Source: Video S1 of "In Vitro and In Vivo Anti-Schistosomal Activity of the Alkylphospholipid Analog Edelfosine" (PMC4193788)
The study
The authors recover adult male and female S. mansoni (LE strain) from infected mice, culture them as pairs in RPMI-1640 medium at 37°C, add edelfosine or related lipids at 1 to 80 µM, and follow the worms for up to 168 h. They also test edelfosine in infected mice.

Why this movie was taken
It is the video record behind the microscope scoring of worm condition. It is grayscale, from an inverted light microscope, with no fluorescent marker described for it. It is a single panel of clips joined together, with printed labels for treatment and incubation time: untreated worms ("Live"), controls heated at 56°C or given 10 µM praziquantel (PZQ), and worms in edelfosine ("EDLF") at several concentrations for 48, 72 or 168 h. Printed hours are incubation times, not a running clock. Male and female symbols mark sex in some clips; arrows were added by the authors. Frame interval and scale are not stated. Parts the paper discusses are the tegument (outer covering), gut, and oral and ventral suckers.

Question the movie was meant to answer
Do movement and morphology of adult worms differ between untreated, control and edelfosine-treated cultures, and at which concentrations and times?

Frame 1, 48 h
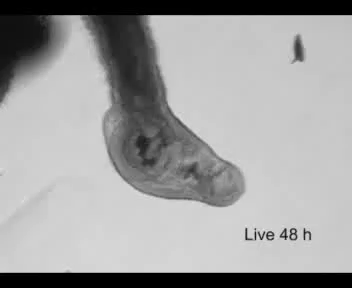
This is the front end of an adult *Schistosoma mansoni*, a blood fluke kept alive outside its host for 48 h without drug. The tip carries the oral sucker, which takes in blood; the ventral sucker, just behind the head region, grips the vein wall. Swallowed haemoglobin is digested in a blind gut, leaving dark haem pigment. A living syncytial tegument covers the worm, absorbing nutrients and shielding it from host immunity, while muscle layers beneath bend and shorten the body. Edelfosine, a lipid analog, could plausibly disturb the tegument's membranes, so the experiment asks whether treated worms lose movement and form, with heat and praziquantel as controls for damage.

Here the untreated worm looks intact. Its tegument is a smooth, continuous outline around the translucent head, with no blebs or peeling, and the finely roughened edge of the trunk fits the tubercles of a male, though no sex symbol confirms this. Dark patches inside the head region are probably pigment in the oesophagus and front gut; the rounded structure around the larger patch may be the ventral sucker overlying it. The head bends sharply from the trunk, which suggests muscle tone, but one frame cannot show movement.

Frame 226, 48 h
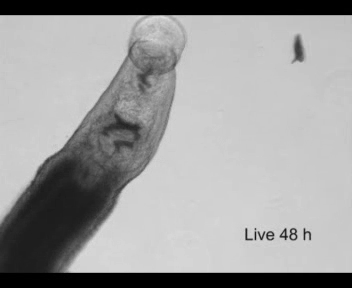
The untreated worm is actively searching: its forebody bends to one side of the trunk, then the other; a thick loop, its own hindbody or another worm, sweeps across the head; and the whole front end then swings round until the head points the opposite way, curves and straightens again. An egg-shaped particle nearby never moves, so neither flow nor a shift of the field explains the reversal. After 48 h in culture, nerves and muscles still work.

The head region shortens and broadens, then is drawn out longer and narrower. Flatworms have no skeleton; probably circular muscles squeeze the soft parenchyma to lengthen the body, while longitudinal fibres contracting on one side bend it. The oral sucker opens from a compact knob into a broad, thin-walled cup, closes and reopens, several times in all. Such repeated reversal fits its own radial muscles probing for attachment better than a change of tilt.

The pigmented patches change outline as the head deforms, and the tegument stretches without visible blebbing or tearing.

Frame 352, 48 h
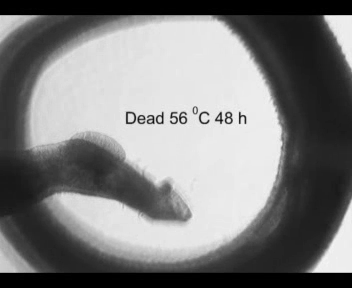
The movie cuts to a different worm, killed at 56°C, and this control shows what a schistosome looks like once its nerves and muscles have stopped. The forebody keeps the same bend, and the sucker rims do not change shape. The only late displacement carries head and coiled trunk together, which fits drift rather than contraction. The coil is therefore a fixed posture, perhaps set as the muscles shortened during heating.

The head region is much darker than in the live worm, and its gut pigment no longer stands out. Heat probably coagulated proteins in muscle and parenchyma so that they scatter light, though thickness and side-on viewing may contribute. The pale, striated dome on the flank is probably the ventral sucker in profile, its stripes fitting radial muscle; a tegument blister is less likely. Fine threads along the forebody may be shed surface material. The serrated trunk edge suggests male tubercles, so gross form outlasts death, and stillness is the clearer sign.

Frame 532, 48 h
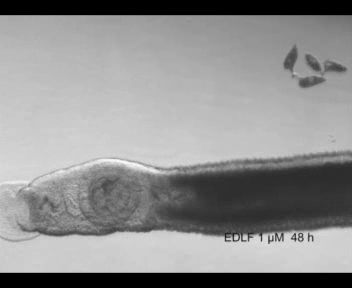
Praziquantel leaves the worms locked in contraction, a different kind of stillness from heat death. Their trunks are dark and compact, one with a wavy, crinkled outline, and the stubby head of the other holds its bend and sucker shape. Both worms shift slightly together early on, then stay still, so there is no clear contraction. In other work, praziquantel opens a schistosome TRPM channel; calcium entry causes spastic paralysis and tegument damage. The shortened bodies fit this, but the onset was not filmed.

The movie then cuts to a worm in 1 µM edelfosine, which looks closer to the untreated animal. Its trunk is extended, the tubercled edge suggests a male, and the translucent head reveals the round ventral sucker. The thin-walled dome at the tip is probably the expanded oral sucker, although a tegument bleb is possible. Nearby spindle-shaped bodies are probably eggs, laid at an unknown time. Form seems largely preserved at this dose; one frame cannot establish movement.

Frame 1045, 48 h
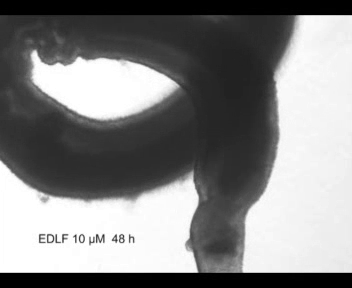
Edelfosine has not stopped movement at 48 h, although the surface looks less healthy as the dose rises. At 1 µM the worm is still strongly active: it shortens its forebody, rears up, swings its head and finally whips its trunk round, while the nearby eggs stay put, so the fluid did not carry it. Its oral sucker changes from a wide, thin-walled cup to a compact cap, which supports calling that dome a sucker rather than a bleb.

At 5 µM another worm, with male-type tubercles, thrashes. Its trunk lashes back and forth by a body width or more within a few frames, straightening and bending, while the pale forebody swings, stretches and folds against it. Body-wall muscle is clearly working; whether this is normal vigour or drug-driven agitation cannot be told without a known frame interval. Its edge is uneven, with a pale marginal layer. A rough lump on the flank rides with the trunk far behind the forebody, too far back for the ventral sucker, so it is more likely swollen tegument or adhering material.

At 10 µM the coil's loop opens, closes and reopens more than once, its area roughly halving between extremes, so trunk muscle is contracting rather than the coil passively unwinding. The forebody barely changes. A cluster of rounded lobes on the coil's inner margin and a small bump on the forebody's flank could be tegument blebs, as expected if the lipid disturbs surface membranes, or adhering material and folds.

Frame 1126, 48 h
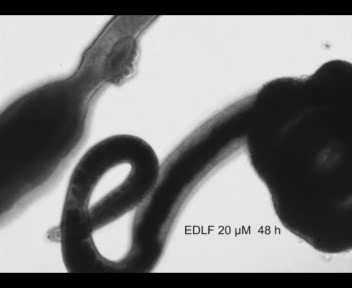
Muscle in the 10 µM worm is still working after 48 h, but mainly in the trunk. The coil's loop closes to about half its open area, reopens almost fully and closes again while the forebody holds its shape, and the overlying trunk segment withdraws and returns, exposing the tubercled edge. These cycles vary in depth, as living contractions do. Probably longitudinal fibres shorten and relax locally, without the wide searching seen in the untreated worm. The small flank bump persists without visible growth.

The movie then cuts to 20 µM. A slender, looped worm with a dark core and paler margins is probably a female whose gut is full of haem pigment. She meets a dense, lobed mass, possibly a tightly coiled male, but their attachment is unclear. Another worm, probably male, has a pale forebody bearing a protruding, rough-edged structure, likely its ventral sucker; the roughness could be normal surface texture or tegument damage. One frame cannot show whether they still move.

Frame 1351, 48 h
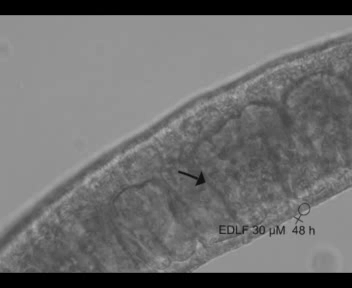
At 20 µM and 48 h, the broad, probably male worm still moves. Its forebody shortens toward the trunk and its ventral sucker turns from side-on to nearly face-on and partly back, while the neighbouring loop stays almost in place, so fluid flow is unlikely. Body-wall muscle is probably pulling and twisting the forebody. The sucker's rim looks smoother as it turns, so its roughness was at least partly folding or viewing angle, weakening my tegument-damage reading. The looped, probably female worm is active only at one end: her pale tip draws back toward the overlying loop, pushes out again, withdraws further, then re-emerges. Since the loop beside it stays in place, her own muscle must be working the tip. The dense mass shows no clear contraction.

The movie then cuts to a female in 30 µM, magnified to show internal anatomy. Her tegument is a smooth, continuous border without blebs. Inside, the arrow marks the area of rounded compartments, possibly a folded or swollen gut, or vitelline lobules, which supply egg yolk and shell material. One frame cannot show whether this arrangement is drug damage or whether the gut still moves.

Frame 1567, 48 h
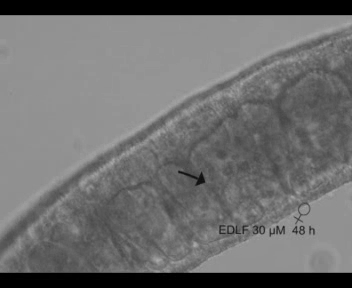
Muscle inside this female is still working after 48 h in 30 µM edelfosine. The wall of the large compartment beside the arrow goes from stepped to smoothly rounded, puckers again, then smooths. A small neighbouring lobe bulges into clear view, fades and returns, and dark granules inside the large compartment change their arrangement. The trunk also slides back and forth, but that alone would carry everything together and could be stage movement; the changes in internal shape are better evidence of activity.

The reversible folding favours the gut over the vitelline lobules I also considered. The schistosome gut wall has its own thin muscle, and its contractions probably stir the contents. Body-wall muscle squeezing yolk tissue, or small focus changes, could produce some of the same effect.

The tegument stays smooth and unbroken throughout, so its visible border gives no sign of blebbing here. Without an untreated female at this magnification, I cannot say whether the compartments are swollen or their movement is slowed.

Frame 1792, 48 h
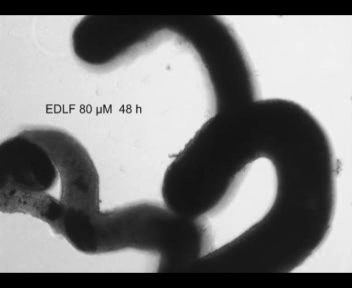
Edelfosine has now damaged the tegument openly: in a 30 µM male, clear rounded vesicles line both flanks of the trunk, where the arrows point, and heap into foamy clumps. The lipid probably inserts into the surface membranes and loosens their hold on the cytoplasm beneath, so fluid pushes them outward as blebs. The vesicles neither grow nor detach here, and the male stays still, unlike the smooth, active female at this dose. Males may be more sensitive, but this is one worm of each sex.

At 40 µM the worms are motionless too. The flap near the head is probably a protruding ventral sucker, with frayed tegument or shed material beside it.

At 80 µM the dark trunks and the paler, probably female worm, with broken pigment patches, hold fixed coils. Their opacity recalls heat death, though thickness and exposure contribute. Their edges show few blebs, so visible blebbing does not simply rise with dose; perhaps these worms died before blebs formed, or shed them. Such short clips cannot exclude slow movement.

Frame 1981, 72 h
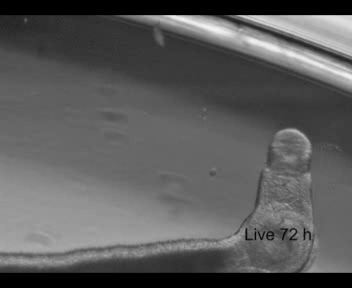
Three days without drug leave the schistosome vigorous, so culture alone does not explain the stillness at 40 and 80 µM at 48 h. This untreated worm, probably a male given its thick trunk, begins with its forebody reared up. It lowers and bends it sharply, shortens it into a stout lobe with a wide oral sucker, stretches it thin, shortens it again and finally rears a second time, folding slightly back over the trunk. A nearby particle barely moves, so flow did not carry it.

Lengthwise lines appear when the forebody is thin, and crosswise creases near the tip when it rears. This fits circular muscle squeezing it longer and longitudinal muscle then shortening it. The ring-like ventral sucker advances headward, most clearly as the stretched forebody shortens. That resembles inchworm crawling, with the oral sucker perhaps gripping, though its attachment is not visible.

The tegument folds without blebbing. A slender body with dark spots beneath the forebody is probably a female partner with gut pigment.

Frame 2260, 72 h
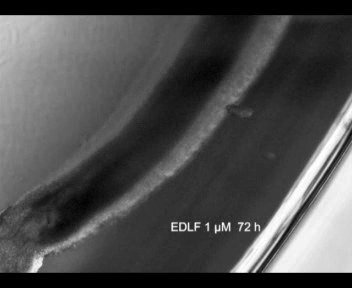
The untreated worm finishes its movement by lowering the reared forebody, dipping its head below the line of the trunk and then reaching forward, as expected if longitudinal muscle relaxes on one side and circular muscle lengthens the forebody. The ventral sucker shows as a ring within the forebody, so the striated strip emerging beneath it is probably the slender partner rather than a sucker.

The worms heated at 56°C show no such reshaping: three bodies shift together once, then stay still, so something moved them passively. The head is straight, so the earlier coil is not a fixed signature of heat death. Dark branching pigment over the ventral sucker, probably the gut fork, also corrects my suggestion that heating hides gut pigment.

The praziquantel worm is a thick, opaque coil with a ragged fringe, consistent with lasting contraction and surface damage; apart from a slight shift of the whole body it keeps its outline, with no visible contraction in this short clip. At 1 µM edelfosine, the new worm keeps an extended trunk and a continuous, tubercled margin, probably male, without obvious blebs. Form is largely preserved at 72 h, but movement is not yet shown.

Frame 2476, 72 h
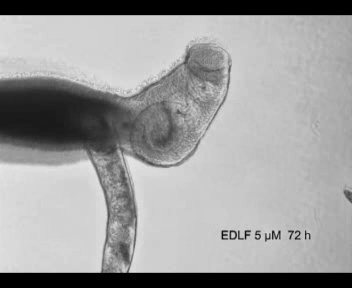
At 72 h in 1 µM edelfosine, the worm's trunk muscle still works. The trunk swings over toward the dish wall and almost straightens, then bows into a tighter curve than it began with, while a particle beside it holds its place for most of the movement as the body passes over it, so flow is not carrying the worm. Longitudinal fibres on the concave side are probably shortening as the curve tightens. Close-set tubercles sharpen along both margins late on, supporting a male; a focus change or slight rolling of the body probably reveals them, so they are not new blebs.

The movie then cuts to 5 µM, where a slender body with patchy pigment emerges from beneath a thick, dark male. She is probably his female partner, still partly held in the gynaecophoric canal, the ventral groove formed by his body folds. His bent forebody shows distinct oral and ventral suckers. The granular fringe along one flank, reaching toward the oral sucker, could be loosening tegument or adhering material; the opposite border is smooth. One frame cannot show whether the pair moves.

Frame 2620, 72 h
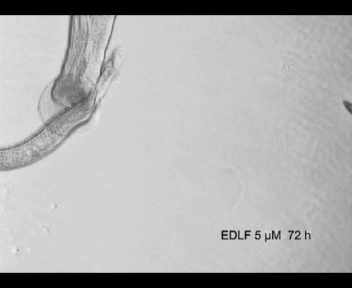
Both partners are still moving vigorously after 72 h in 5 µM edelfosine, so this dose has not silenced their nerves and muscles. The male swings his forebody from side to side, shortens and widens it, then draws it out narrow. A wavy internal line between his suckers, probably the oesophagus, gives way to straight lengthwise lines. The slender worm's loop ends in a head with a small oral sucker and a stalked ventral sucker, strengthening my female reading. She sweeps past his oral sucker, swings away, bends back and finally reaches across it, while nearby particles stay put, so flow is not carrying her.

A thin transparent dome spreads beyond the male's compact oral sucker and persists. It is probably the flared sucker rim, as in probing for grip; a fluid-filled tegument bleb remains possible. The flank fringe is no longer obvious, so loose adhering material or viewing angle may explain it better than widespread tegument loss. Whether the pair stays coupled cannot be seen.

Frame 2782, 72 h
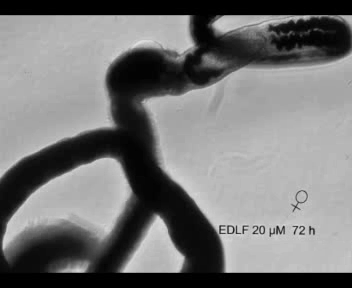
The worms at 10 µM are still vigorous at 72 h. The thin, translucent body draws its loops back and then thrusts out a curled end bearing a cup-like lobe, probably a head with its oral sucker. This end tucks in and withdraws until only rounded bends show; later a tapered tip reaches out, hooks round and curls up again. Beside it, the dark trunk repeatedly opens its sharp elbow and tightens it. Some of the shared displacement could be drift or stage movement, but that would not curl an end or change a bend. Longitudinal muscle is probably contracting and relaxing by turns, so this dose has not paralysed the worms. The visible margins look smooth, without obvious blebs.

The movie then cuts to a female at 20 µM. Two dark, scalloped columns in her translucent stretch are probably gut filled with haem pigment; their jagged edge may reflect a puckered gut wall or clumped contents. A clear dome and a wrinkled margin by the dark bend suggest tegument lifting from the tissue beneath, though an overlapping body fold is possible. The fringe on a nearby coil could be surface damage or adhering material. One frame cannot show whether she moves.

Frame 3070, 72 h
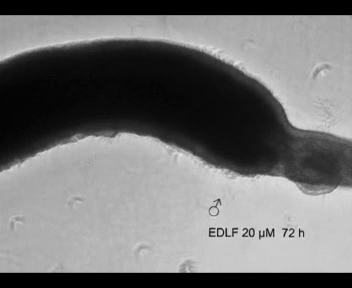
The female's muscle still works after 72 h in 20 µM edelfosine, though only weakly compared with the pair at 5 µM. Her upper bend slides toward the translucent stretch while the lower coils and nearby debris hardly move. A clear gap within the dark hooked segment closes, reopens and closes again as the segment crossing it shifts, and such a reversal is easier to explain by contraction than by drift. The jagged gut columns also slide along, probably carried by body-wall contraction. The clear dome travels with the bend without collapsing, so it belongs to her body, as expected of a tegument bleb; a fold is still possible.

The movie then cuts to a male at the same dose and time. His trunk holds its curve, shifting only slightly, but his ventral sucker is alive: its rim draws in, narrower and darker, then spreads back to its former width. The trunk outline stays put as this happens, so the sucker's own muscle is probably contracting. His thick trunk has an irregular, flaking edge on both flanks, less even than tubercles alone would make, suggesting eroding tegument. The forebody is smoother. As at 30 µM, the male's surface looks worse than the female's, but the sample is tiny; he is not dead, though his trunk may be paralysed.

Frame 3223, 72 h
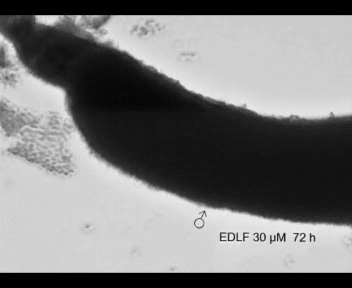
By 72 h in 30 µM edelfosine, neither sex shows muscle activity. The female's bends and the boundaries inside her body stay fixed, with only a trace of movement shared across the field, whereas the 48 h female at this dose was still reshaping her gut. Longer exposure has probably silenced nerve and muscle in females too, though these are different worms in short clips. Her dark core stops abruptly at a clear patch, perhaps where gut pigment has broken up or body contents have separated. The pale halo around her coil is mostly out-of-focus body, not a swollen tegument.

The male is also motionless. His forebody is dark and stubby, one flank has a short ragged fringe, and the other a lumpy, layered edge. Blebs like those on the 48 h male may have collapsed or shed, leaving eroded tegument, but tubercles contribute to the roughness. The granular sheets by his head could be sloughed surface, regurgitated material or culture debris; their origin was not filmed.

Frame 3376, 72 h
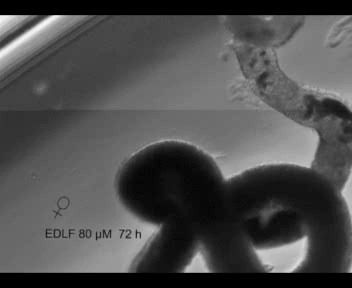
By 72 h in 40 µM edelfosine, neither sex shows muscle activity, which extends the stillness seen at 30 µM. The female keeps an angular bend and a fixed outline. Her border is continuous with no obvious blebs, so she has probably lost nerve and muscle function without gross loss of her surface, though her dark body hides the interior. The male's curve and stubby forebody are equally fixed. A granular fringe along his concave flank and a hazy tuft at the base of the forebody suggest eroding tegument, although the tuft could be adhering debris or part of the ventral sucker.

The movie then cuts to a female in 80 µM. The haem pigment in her pale stretch lies in separate clumps, so the gut column has probably broken up or partly emptied. Fine fringe along that stretch fits a fraying tegument. Her dark coils may reflect dense vitelline tissue as well as damage. One frame cannot show whether she moves.

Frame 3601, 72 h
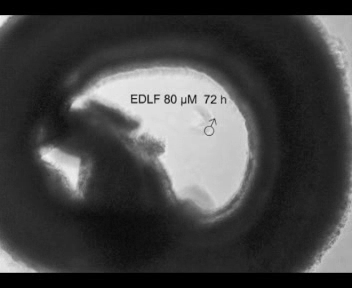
Both sexes are motionless after 72 h in 80 µM edelfosine, as at 30 and 40 µM, so muscle function has probably been lost. The female's coils stay fixed, and the separate haem clumps in her pale stretch keep their spacing. Her gut wall is therefore not visibly churning its contents, unlike the 48 h female at 30 µM. The fringe beside that stretch neither spreads nor detaches, so any surface loss happened earlier or is too slow to see.

The movie then cuts to a male, whose thick trunk holds a tight, opaque coil. That posture could mean lasting contraction, but only the end state was filmed. Small rounded lumps line part of his outer flank, and a pale dome sits on the inner margin. Both could be tegument blebs, which would weaken my earlier idea that worms at 80 µM die before blebbing, although tubercles and a body fold are alternatives. The granular clump inside the coil is probably sloughing tegument or adhering debris.

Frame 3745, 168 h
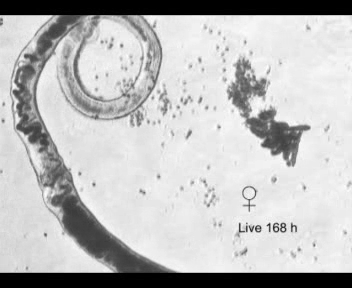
A full week in culture without drug leaves this female schistosome's neuromuscular system vigorous, so culture time alone does not explain the immobility at 30 to 80 µM at 72 h. Her slender forebody stretches out, sweeps inward across her own trunk, winds into a tight coil and then opens it somewhat, while her hind trunk barely shifts and nearby particles stay put. Circular muscle probably lengthens the forebody as longitudinal fibres on the inner side of the bend shorten.

As the forebody extends, a compact pigment patch behind the head spreads into a long, faint streak, probably gut contents thinned by body stretching or moved by the gut wall.

The tegument stays smooth, without blebs. Jagged, partly separate dark segments fill the gut of this healthy worm too, so those features in the 20 and 80 µM females are not reliable signs of drug damage. The dense hind trunk probably combines gut pigment with vitelline tissue.

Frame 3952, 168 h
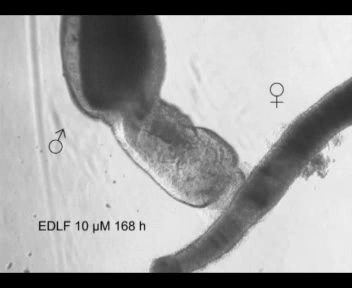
A full week in 10 µM edelfosine has probably silenced this female and damaged her surface. Her bend, dark rounded end and central pigment stay fixed, while the untreated female at 168 h was coiling and uncoiling and worms at 10 µM still moved at 48 and 72 h. A lower dose thus seems to need longer exposure, although these are different worms in short clips.

Both her margins are finely frayed. In a magnified female at the same dose, the arrow marks a thin, pale sheet running just outside the dark body, with ragged granular material on the opposite flank. The syncytial tegument is probably lifting and peeling off the tissue beneath; adhering debris could add to the fringe.

The movie then cuts to a pair. The female is opaque with a shaggy edge. The male's granular forebody has a lobed, wrinkled side, and a clear layer borders his dark trunk, suggesting swollen or separating tegument, although suckers and body folds could contribute. One frame cannot show whether they move.

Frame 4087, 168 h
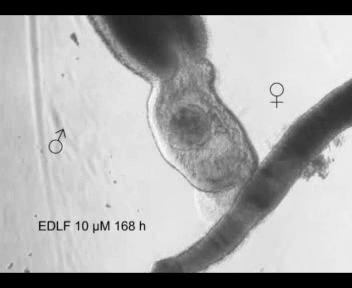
The male still has working nerves and muscle after 168 h in 10 µM edelfosine, while the female beside him stays motionless with a fixed fringe. He draws his stubby forebody out into a narrow column with lengthwise internal lines, as circular muscle probably squeezes it, then longitudinal fibres shorten and thicken it again.

His thin-walled oral sucker stays beside the female throughout, so it may be gripping her or the dish. As the forebody shortens, the ventral sucker advances toward it, resembling the untreated male's inchworm movement. The ventral sucker also turns from profile to face-on, and its centre darkens as its cup probably changes shape.

Stretching smooths the lobed flank, so I was wrong to read it as swollen tegument: it was largely a contraction fold. The clear margin reshapes with his body, making separation doubtful there too. At this dose, this female looks worse than this male, which weakens my suggestion that males are more sensitive.

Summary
Adult schistosomes move by setting circular muscle, which lengthens the body, against longitudinal muscle, which shortens and bends it, while a living syncytial tegument folds over them. Untreated worms reshaped their forebodies at 48 and 72 h, and an untreated female coiled and uncoiled at 168 h, so culture alone did not stop them. Worms killed at 56°C kept fixed postures; praziquantel worms were compact and moved only as whole bodies, fitting the spastic paralysis known from other work (PMC6901322).

In edelfosine, worms at 1 and 5 µM moved at 48 and 72 h, and the 5 µM worm at 48 h thrashed. At 10 µM movement was confined mainly to the trunk in the 48 h worm but vigorous at 72 h. At 20 µM it was weak: at 48 h a forebody and sucker turned and a female tip withdrew and re-emerged; at 72 h a female slid her bend and a male contracted only his ventral sucker. At 30 µM, a 48 h female reshaped her gut while a male was motionless and blebbed; by 72 h both sexes were still. No movement appeared at 40 or 80 µM. By 168 h in 10 µM, the female was still and frayed, while the male stretched and shortened. Edelfosine probably disturbs tegument membranes, but its target was not shown.

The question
Partly. Movement differs clearly: untreated worms were active at 48, 72 and 168 h, whereas worms were motionless in 40 and 80 µM at 48 h and in 30 to 80 µM at 72 h. At 1 and 5 µM movement was not reduced, though the 5 µM worm at 48 h had an uneven surface; at 10 to 30 µM results vary between individuals and with exposure, with 20 µM already weak. Morphology differs less consistently. The 30 µM male at 48 h gives the clearest blebs and the 10 µM female at 168 h the clearest peeling; elsewhere tubercles, folds and debris confuse the reading. Different worms in short, unreplicated clips of unstated speed cannot give an exact threshold or follow one worm's decline. Nor can they separate paralysis from death: a study of the related drug miltefosine required two minutes without any movement to call a worm dead (PMC5589257).

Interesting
1. Sex difference may depend on exposure. The male looked worse at 30 µM, 48 h, but the female did at 10 µM, 168 h. Tegument, uptake or pairing could contribute. Confidence is low, with one or two worms per sex. Test: score many paired and separated worms blind, and measure drug uptake.

2. Local movement may outlast locomotion. The 20 µM male at 72 h contracted and spread his ventral sucker while his trunk stayed put, and the 30 µM female's compartment wall puckered and smoothed at 48 h, suggesting working gut muscle, though body-wall squeezing is possible. Confidence is moderate for activity, low for the gut as its source. Scoring whole-body movement alone could therefore call living worms dead. Test: track suckers, gut and body wall in the same worms over time, alongside a viability dye.

3. Visible blebbing does not rise simply with dose. Foamy vesicles at 30 µM, 48 h contrast with few at 80 µM. Rapid death could prevent blebs, or they could be shed early. Confidence is low, because opaque bodies hide detail and possible blebs appear at 80 µM, 72 h. Test: film single worms from drug addition with a membrane dye, then use electron microscopy.

